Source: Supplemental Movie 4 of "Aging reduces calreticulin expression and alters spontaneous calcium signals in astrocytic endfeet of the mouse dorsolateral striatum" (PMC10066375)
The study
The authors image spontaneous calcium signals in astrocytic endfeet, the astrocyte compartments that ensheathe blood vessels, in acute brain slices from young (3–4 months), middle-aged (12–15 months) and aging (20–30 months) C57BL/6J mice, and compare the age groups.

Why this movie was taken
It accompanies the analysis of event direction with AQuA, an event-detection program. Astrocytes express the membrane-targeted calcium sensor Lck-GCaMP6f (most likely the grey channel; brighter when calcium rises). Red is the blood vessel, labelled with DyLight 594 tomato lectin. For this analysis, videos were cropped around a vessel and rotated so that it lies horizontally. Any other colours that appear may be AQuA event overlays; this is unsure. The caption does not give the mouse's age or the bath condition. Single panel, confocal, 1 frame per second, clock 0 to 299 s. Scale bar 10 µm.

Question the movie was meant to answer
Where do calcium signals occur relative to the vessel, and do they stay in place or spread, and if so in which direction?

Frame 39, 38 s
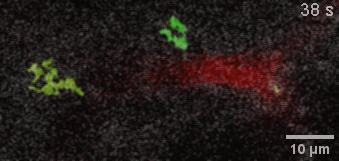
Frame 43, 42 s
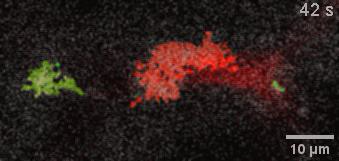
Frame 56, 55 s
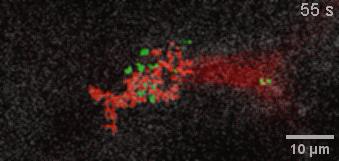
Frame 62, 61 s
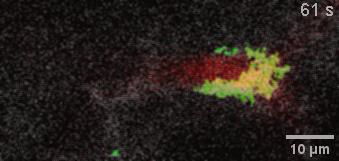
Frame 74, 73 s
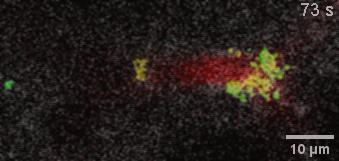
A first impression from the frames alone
The same branched process is recruited in both directions, and inward activity does not ignite the endfoot. At 12-25 s activity is first marked in the distal arm, then nearer the vessel. The order repeats at 208-222 s: distal arm alone at 210 s, both parts at 213 s, only the part near the vessel at 222 s. At 52-59 s the order is reversed, with activity leaving the endfoot territory and then filling the arm into neuropil. Neither inward episode promptly fires the endfoot, and spots persist near the wall for many seconds (63-69 s and 230-248 s). Inference: this is a two-way route with weak inward coupling, unlike the process on the opposite side, whose activity often precedes firing. Separate foci lighting in sequence would look similar.

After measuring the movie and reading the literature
Astrocyte branch lights up in both orders
In one five-minute movie, a forked astrocyte branch beside a brain blood vessel lit up three times, once outward from the vessel and twice with its far arm first, but the "inward" cases were two parts lighting 4-5 seconds apart rather than a travelling wave, and three events cannot show how strongly the branch is linked to the vessel-wrapping endfoot.

Two tests the claim needs cannot be run on this file: fast three-dimensional imaging and proof that the parts belong to one cell. Two that could be run, on coupling to the endfoot, came out at chance.

Beside the faded end of this striatal vessel lies a small forked structure: a stem into the neuropil, a junction, a lateral arm and a piece reaching the left endfoot. The coloured AQuA masks spare the blue channel, so the order could be tested without them.

The reader's sequence is real in 3 of 3 episodes. In 2 of 3 the stem rises first (12.6 and 207.5-208.7 s) and the vessel-side Y follows at 17.2-17.4 and 212.6-213.3 s. In 1 of 3 the order reverses: proximal piece 54.5, junction 54.9, near stem 55.4, far stem 57.0 s.

"Inward" hides the shape. Only the outward episode shows a graded order, about 5-6 um/s by my estimate. In the stem-first episodes there is a 4-5 s step at about the same place and no front across it; in episode 3 the stem itself lit mainly outward. The near stem dims, then lights again with the Y. Of 5 stem events that did not follow the Y, 2 were followed by it. This fits locally excitable segments with an unreliable step. Counting against that, the junction did not lead within the Y, and the lateral arm and both stem segments also fired alone, so separate foci remain a serious rival.

The coupling inference is weaker. The left endfoot did not fire soon after 2 of 2 stem-first episodes, though its lower edge rose slightly in one; it next fired 24-26 s after Y onset. Such silence has probability 0.34 at its mean rate. Outward, only 1 of about 8 endfoot events was followed by the whole process, 14 s later, and that coincidence is at chance (p 0.62). Inward-outward asymmetry is therefore not shown. The opposite lobe clearly led in only 2 of 7 events. An exploratory closeness of stem and right-endfoot onsets is uncorrected.

The paper plots towards and away percentages, and Fig. 2c-d appears to show this vessel, but the panels and passages I read do not describe this process. Its 5 um rule and compass-based score might exclude or mis-sign activity on this side (inference). The nearest opened work, PMC11089000, reports conditional distal-to-soma spread with failures; one- or two-way endfoot spread is also published (PMC7758506). What is left is one process, in one movie, measured in both orders. No repeat was established elsewhere.

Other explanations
1. Separate overlapping foci, branches or cells lighting in sequence (about 30%). For: step with no front across it, solo firing of each part, junction not leading, first spot in episode 1 at the crop's lower edge at 11-12 s, one plane at 1 Hz. Against: 3 of 3 Y onsets near a stem onset, graded order in episode 2, stem re-lighting after Y onset in 2 of 2 stem-first episodes.
2. A continuous two-way route with specifically weak inward coupling, the reader's reading (about 10%). For: order reversal, endfoot not firing in 2 of 2. Against: no inward front; 7 of 8 endfoot events did not go outward either; chance-level statistics.
3. A shared slow driver (about 5%). Stem onsets lie near right-endfoot onsets: mean nearest lag 3.7-5.8 s against 12.6 s by chance at the tested threshold 0.45; uncorrected p 0.003-0.053 over 12 threshold-by-region tests, 3-6 stem onsets each, lags of both signs. Exploratory. Against: no link of stem onsets with left-endfoot onsets (p 0.95).
4. AQuA masks, drift, focus or display (under 5%): the orders are in raw blue with sub-pixel lateral drift; axial focus changes cannot be measured in one plane.
Opposite-side contrast: partly true at best. The upper-lobe ROI led the endfoot by 4-5 s in 2 of 7 events (41, 239 s), was within 1 s in 3 of 7 (74, 124, 278 s), lagged by 4 s in 1 of 7 (93 s) and was unusable in 1 of 7 (159 s, lobe rise only 0.18, although the wider upper-endfoot ROI was raised beforehand).

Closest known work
Nearest opened: PMC11089000 (Rupprecht 2024, passages). Astrocyte signals travel from distal processes to the soma over seconds, conditionally; some start distally, decay and fail to activate the soma. Same: distal-first order on a seconds scale, with failures. Differs: hippocampus in vivo, soma as target. Left as new here: one process beside a vessel, recorded in both orders, with a step at about the same place in 2 of 2 stem-first episodes, next to an endfoot.
PMC11649242 (Lines 2024, passages): arbor activity stays local below about 23% active area. Differs: soma, sensory-evoked.
PMC7758506 (2020, passages): endfoot calcium starts at hot spots that spread one way, both ways or stay local. Differs: in vivo, whisker-evoked, around the endfoot rather than along a neuropil process.
PMC10066375 (source, opened): both directions as event percentages only.
PMC4632942: search abstract only, not opened; spot-like activity in astrocyte subdomains.

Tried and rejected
Overlay as the source of the sequence: rejected. Smooth inward wave: not found in 2 of 2 stem-first episodes. Endfoot activity raising the chance of process firing: at chance, p 0.62. Endfoot silence as proof of weak coupling: expected by chance with p 0.34. Refractory left endfoot: unlikely, quiet from 0 s before episode 1 and, apart from a low upper rise near 194 s, since about 166 s before episode 3. Stem versus left-endfoot onsets: no association, p 0.95. Trace cross-correlation at zero lag: proximal piece against left endfoot -0.03 and right endfoot 0.15, neither beyond chance. Border-crossing component counts: merged events, not relied on. A check failed on array shape and was rerun as a check.

